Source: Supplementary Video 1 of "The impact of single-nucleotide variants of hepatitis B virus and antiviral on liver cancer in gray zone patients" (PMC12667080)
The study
The authors follow patients with chronic hepatitis B and test, in cultured human Huh7 liver cancer cells, what hepatitis B virus (HBV) and its single-nucleotide variants do to mitochondria, metabolism and calcium.

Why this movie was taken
It belongs to a set of nine comparing mitochondria in cells transfected with different plasmids: empty vector, wild-type HBV, or mutant HBV. If the match is right, this is the virus-free control (empty pCDNA vector). Mitochondria are labelled with MitoTracker Red (red). Single panel, live-cell confocal fluorescence. The printed clock runs from 0 to 1100 s; the supplement instead states 50 frames at 2-min increments, which does not match, so the frame interval is uncertain. Scale bar 10 µm.

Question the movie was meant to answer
What shape do the mitochondria have in this cell, and how do they move or change over time?

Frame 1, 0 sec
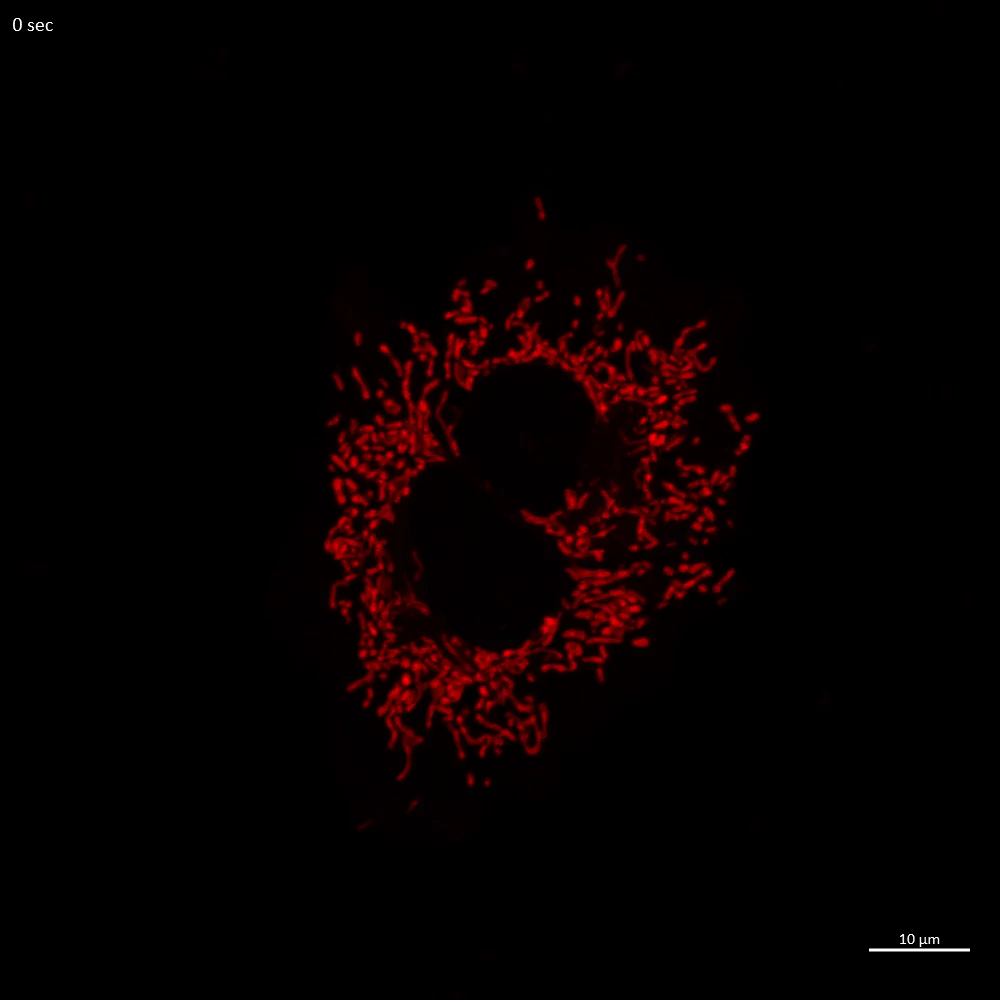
This is a cultured Huh7 liver cancer cell, probably the virus-free, empty-vector control, whose mitochondria have taken up MitoTracker Red. The dye is drawn in by the voltage across the inner membrane, so labelled mitochondria were energized when they loaded it. Mitochondrial shape reflects a balance: in mammalian cells, mitofusins and OPA1 join mitochondria, Drp1 divides them, and kinesin and dynein carry them along microtubules. Other work links HBV to Drp1-driven fragmentation, so this cell should show the baseline shape and movement against which the viral plasmids are judged.

At the start, the mitochondria form a mixed, mostly short population: rods and ovals about 1–3 µm long, some longer bent or branched tubules, and a few rings or loops, rather than one continuous network. Some breaks may be tubules leaving the thin optical section. The mitochondria crowd around two unlabelled, rounded nuclei and thin out toward the periphery, where a few isolated ones lie. Because one mitochondrial mantle surrounds both nuclei, with almost none between them, this is probably a single binucleate cell, though two abutting cells remain possible without a membrane marker. The short forms suggest that fission weighs substantially against fusion here, but a single frame cannot show either event or any transport.

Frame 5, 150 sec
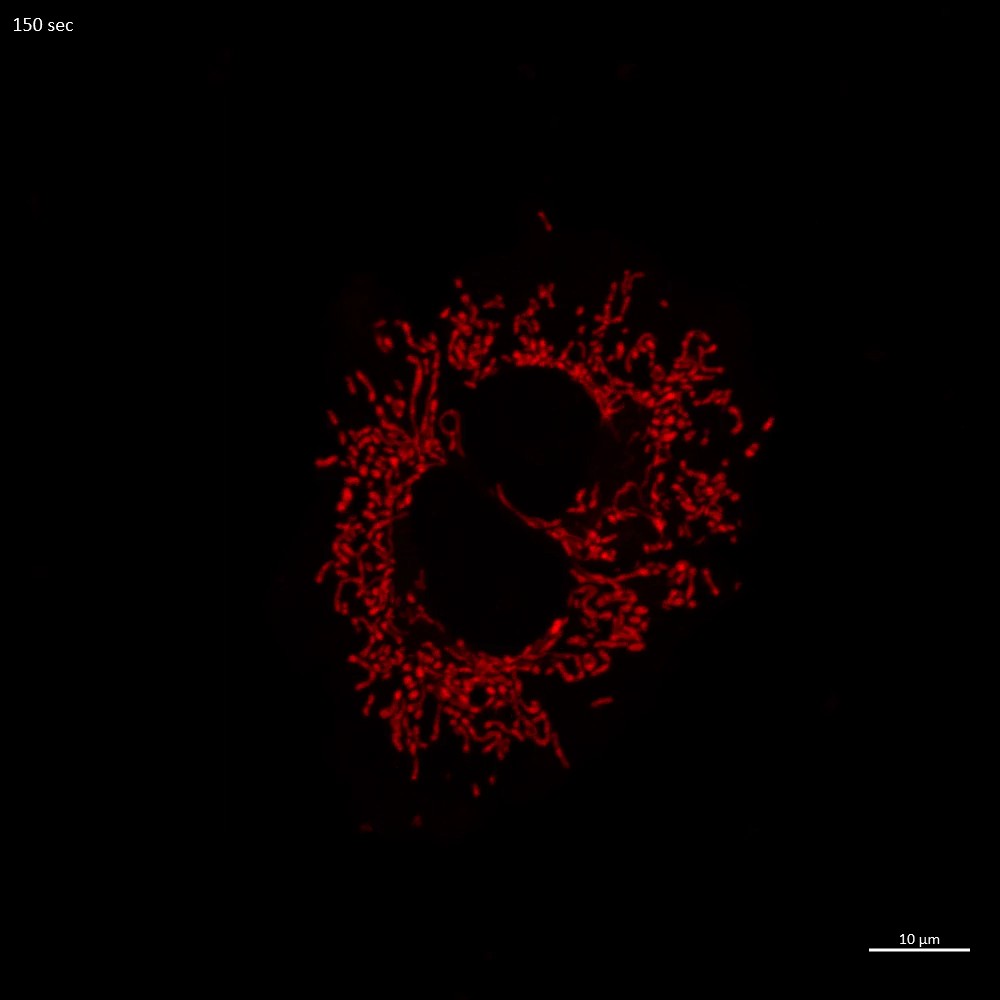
The cell is reshaping its mitochondria one by one while the perinuclear mantle as a whole stays in place. The clearest case is a tubule in the cleft between the two nuclei, whose tip advances about 4 µm over 150 s. This averages only about 0.025 µm/s, far below the speed of a single kinesin run in other cells, so motors are probably pulling it intermittently along microtubules, or its tip is riding on growing microtubules or moving ER. Beside the upper nucleus, a bent tubule curls into a lollipop-like loop within the first 50 s and then keeps that form; whether its membrane fused with itself or merely touches cannot be resolved. Nearby, longer parallel tubules become prominent, through extension, end-to-end fusion or movement into the optical section.

Outlying mitochondria shift by only 1–2 µm, and short rods still dominate. The cell shows neither wholesale fragmentation nor collapse, and MitoTracker stays within mitochondria, giving no sign of mass depolarization.

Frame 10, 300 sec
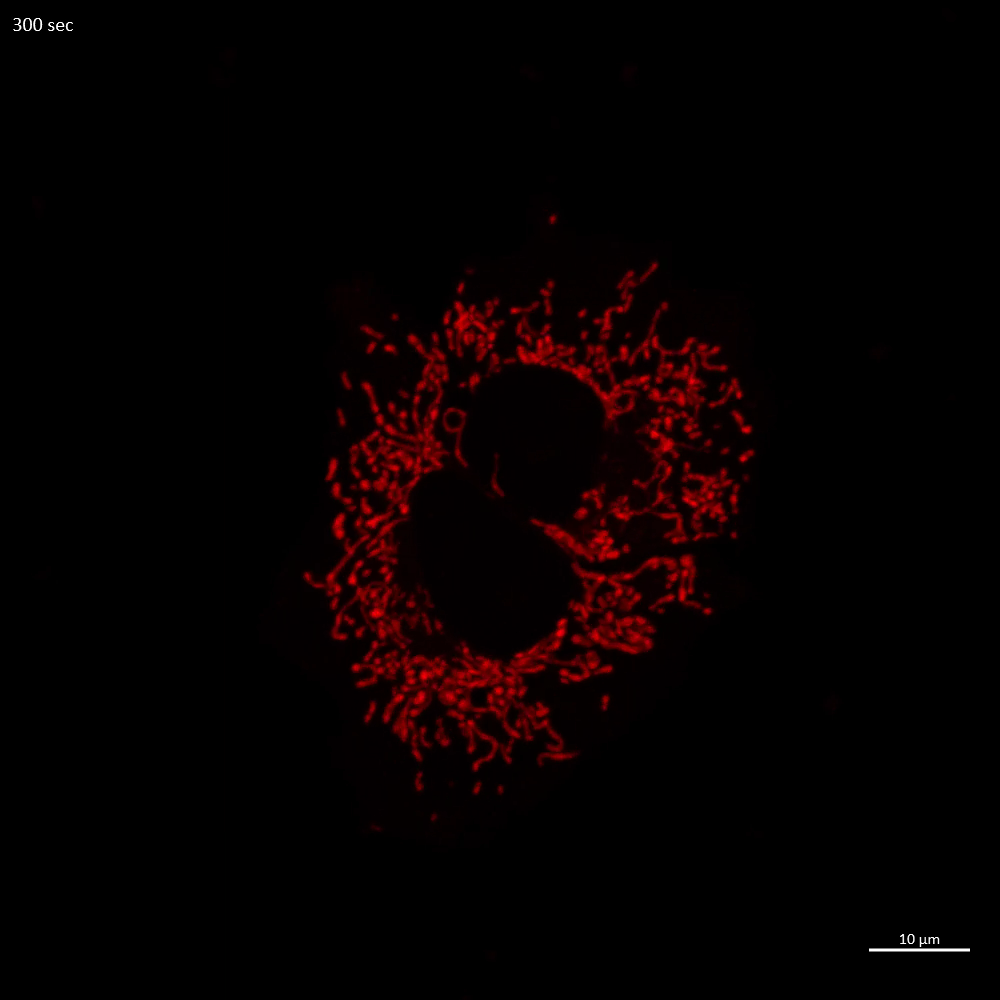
The cell divides a mitochondrion at its lower pole, the clearest fission so far. A radial tubule about 4 µm long, still joined to the mantle, thins at one point from 100 s; by 250 s the signal there has dropped close to the cytoplasm around it, and at 300 s the outer piece, about 2 µm long, is an isolated rod. A lasting constriction that then breaks fits Drp1-driven division, although Drp1 is not labelled.

A second probable division occurs in the cleft between the nuclei. The tubule that had been advancing there looks continuous at 250 s, its tip bending over the edge of the upper nucleus. By 300 s, a piece about 4 µm long lies separated from the remaining stem by a similar gap. Fission followed by retraction of the stem would fit, but the linking stretch may have left the optical section.

Longer forms also appear: beside the lower nucleus, a thin tubule about 11 µm long now reaches the periphery, through stretching, fusion or entry into focus. The parallel tubules near the upper nucleus become shorter and more beaded. Near the lower margin, another tubule swings sideways by 200 s, as if tethered at one end. The lollipop loop persists, so it is a stable shape rather than a passing bend.

These opposing local changes leave the mixed population intact, consistent with ongoing remodelling rather than progressive fragmentation.

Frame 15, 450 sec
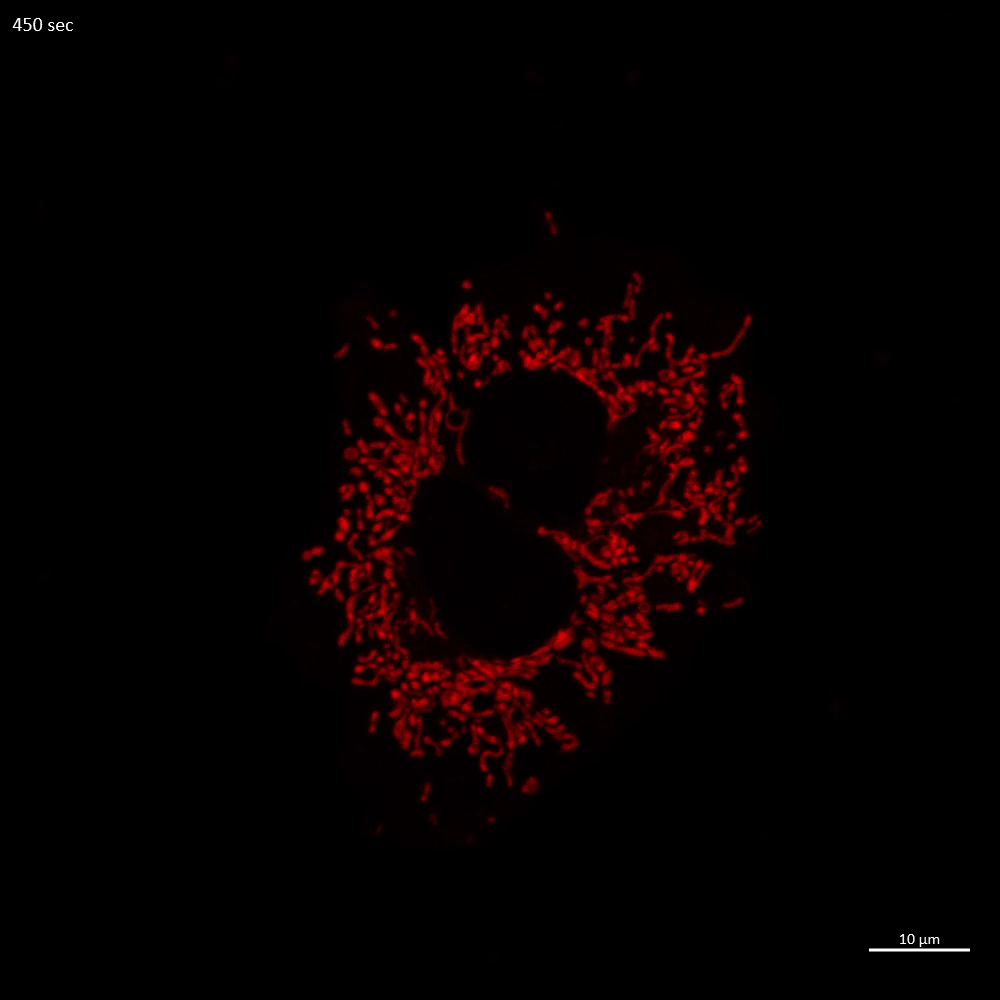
The cell keeps extending some mitochondria while it breaks up or folds others. The separated piece between the nuclei stays apart from its stem for the whole interval, which strengthens the fission reading; it also shortens to about 2.5 µm, by contracting or because its end left the optical section. The 11 µm tubule beside the lower nucleus now appears interrupted, so that long form was short-lived. Meanwhile, flanking the upper nucleus on the opposite side from the loop, a tubule extends about 6 µm toward the cell edge, probably drawn out along a microtubule.

The lollipop loop persists, and by 380 s a thin tubule from the mantle reaches its far side; this may be fusion or only contact. Small rings appear in the outer mantle, including one at the lower margin. Elsewhere, donut mitochondria can accompany oxidative stress, possibly including imaging light, but curled or end-on tubules would look similar. MitoTracker remains confined to mitochondria, so there is still no sign of mass depolarization.

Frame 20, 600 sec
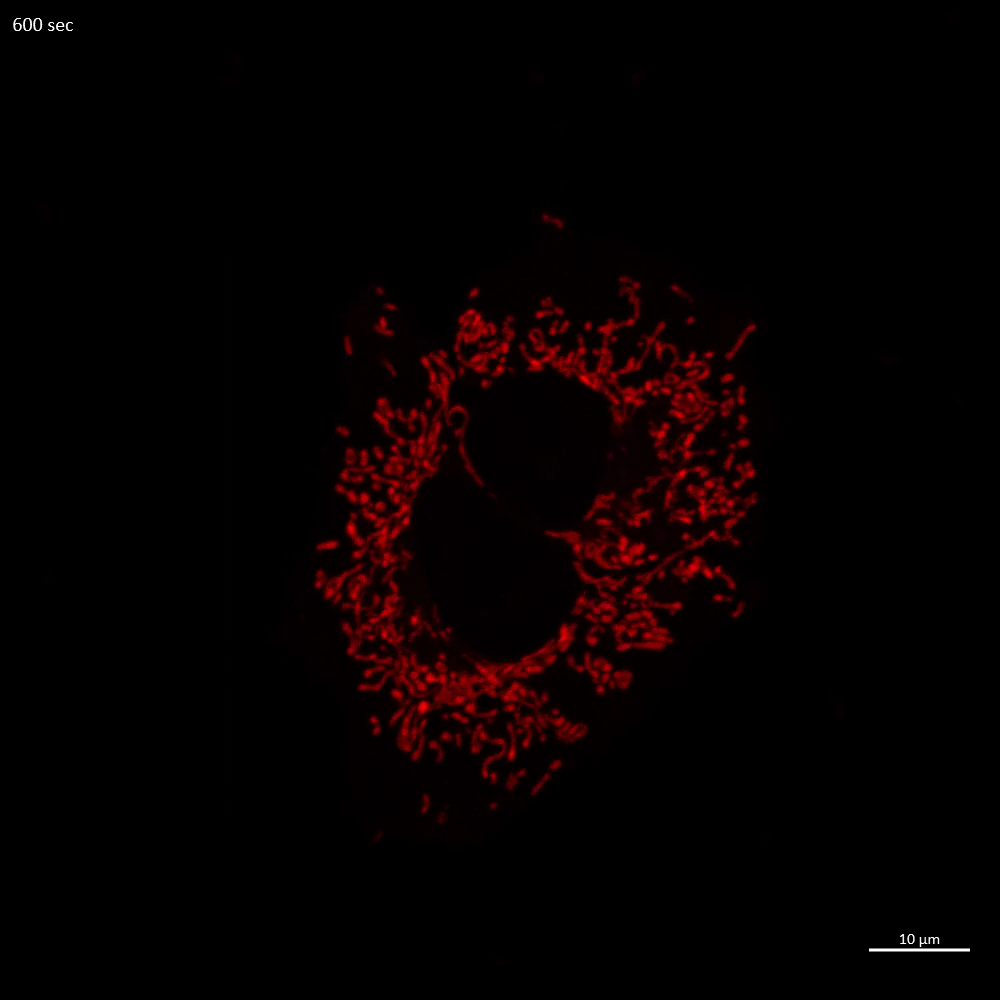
The cell probably joins the piece released in the cleft to a different mitochondrion, the lollipop. By 500 s the piece has moved about 1 µm toward the lollipop's tail and the two meet; a dark gap parts them at 550 s, and at 600 s the tail runs into the place where the piece lay, with only a tiny fragment beyond it. The stretch of cleft between there and the former stem, about 5 µm, is now as dim as it was before any tubule entered it, so the earlier break has lasted 300 s and fission remains its best explanation. Division followed by fusion is a common paired sequence in HeLa cells (PMC3359327). The momentary gap at 550 s could be a failed or reversed joining, or a thin tubule leaving the optical section.

Another candidate for division is the tubule that had extended toward the cell edge: by 550 s its outer 4 µm is a separate rod, still apart at 600 s. At the lower pole, the rod shed earlier stays isolated, and by 600 s a neighbouring radial tubule seems to release its outer 2 µm too. Beside the lower nucleus, a tubule roughly 11 µm long again reaches outward, by extension, fusion or refocusing. At the lower margin, a straight rod replaces the ring, suggesting a curled mitochondrion opened, whereas a ring just over 1 µm across at the mantle's outer edge, on the loop's side, stays closed.

The mixed population persists, without net fragmentation.

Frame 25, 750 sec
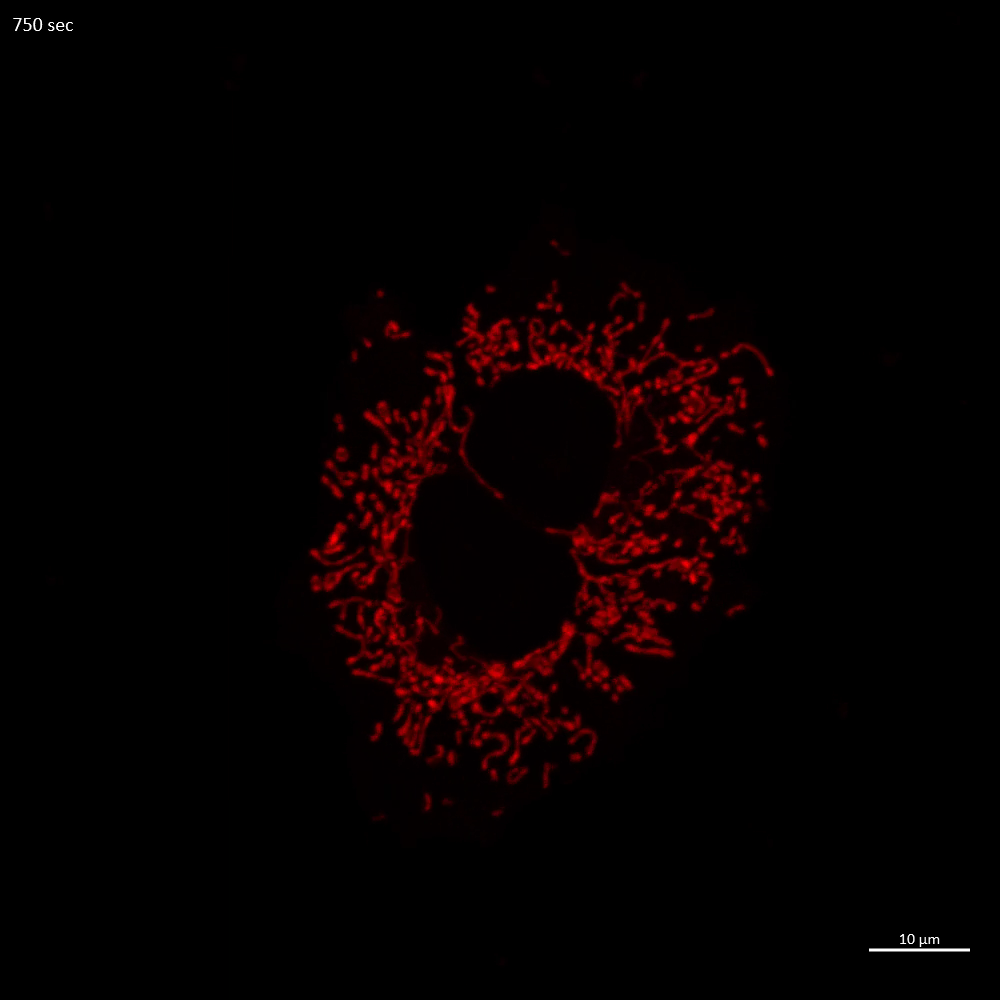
The cell opens the long-lived lollipop loop, showing that its curled end can straighten rather than staying sealed as a ring. The loop has a gap in one side by 650 s and is a hook by 700 s; at 750 s a mantle tubule meets the hook's base, making an apparent three-way junction. Fusion would fit, but contact remains possible.

The tail stays in one piece across the place where the cleft fragment joined it, from 650 s through 750 s, which favours lasting fusion over a passing touch. Its end reaches farther along the cleft by 650 s, then draws back by about 1.5 µm, and the dark gap of several micrometres to the former stem remains.

The outer rod I proposed as a fission product bends into an arch, and its inner end now lies close to the mantle again, leaving possible rejoining unresolved. Thin tubules appear beside the upper nucleus, by extension or entry into focus. The isolated mitochondrion beyond that nucleus shifts about 2.5 µm inward while dimming, probably through dynein transport or local cytoplasmic movement, partly leaving focus.

Short and long forms still coexist, without wholesale fragmentation.

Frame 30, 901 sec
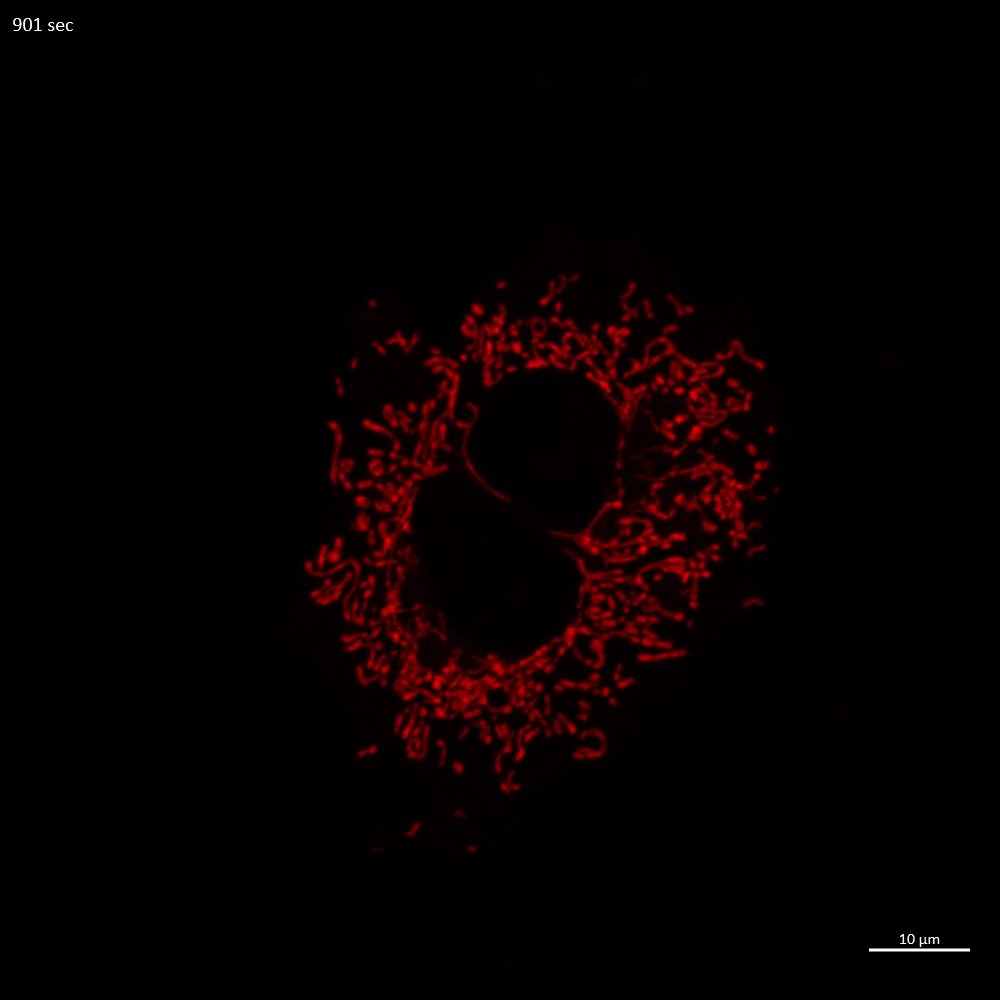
The cell extends a thin mitochondrion along the surface of the upper nucleus, on the side away from the hook, while a second one grows toward it. The upper strand's tip advances about 1.5–2 µm; at 851 s a short tubule rises about 2.5 µm from the mantle on the other side to face it. By 901 s that stretch is a row of beads, but a dark gap of about 1 µm still parts the two ends. Intermittent pulling along microtubules would fit, although thin tubules entering focus could contribute, and neither fission nor fusion is established.

The arched outer rod now looks continuous with the mantle, which favours rejoining without proving it. Along the opposite margin, tubules of about 5 µm or more replace shorter rods, through fusion, stretching or refocusing.

The outlier beyond the upper nucleus moves about another 2.5 µm inward, while several at the opposite pole move about 3 µm outward. The shared direction could mean cytoplasmic flow, but the faint glow that marks the cell's border shifts by no more than about 1 µm at either end, and one outlier lying among those at the lower pole travels only about 1 µm. That fits motor transport of individual mitochondria at least as well. The nuclei and mixed mantle stay in place.

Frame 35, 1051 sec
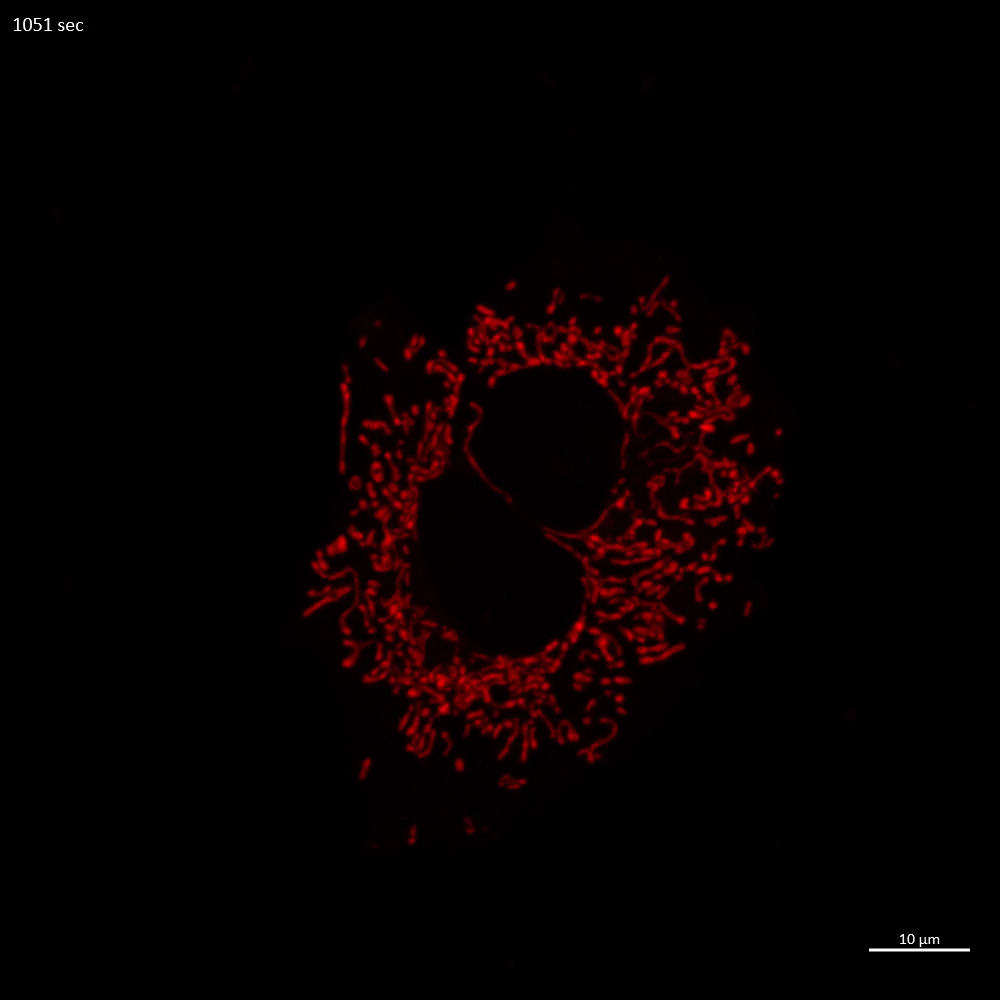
The cell assembles a long mitochondrion along its margin, on the hook's side of the upper nucleus. At 951 s a tubule about 5.5 µm long points at a separate 2 µm rod, with a dark gap of nearly 2 µm between them. By 1000 s the gap is bridged by a thinner stretch and the joined tubule measures about 9.5 µm; by 1051 s it runs into a further short piece at its tip and exceeds 10 µm. End-to-end fusion, with stretching along a microtubule, is the likeliest explanation, although rods lying in line without merging would look similar.

On the opposite face of that nucleus, the gap between the strand and the mantle tubule widens to about 1.5 µm at 951 s and persists to 1051 s, with isolated beads in between, so the two growing ends have not joined. The hook's curl relaxes into a wave, and a tubule along the lower nucleus advances about 2 µm into the cleft.

Among the outliers at the lower pole, one shifts inward and another outward, which weakens the idea of a shared flow. Joining and separating still roughly offset each other, and the mixed population remains.

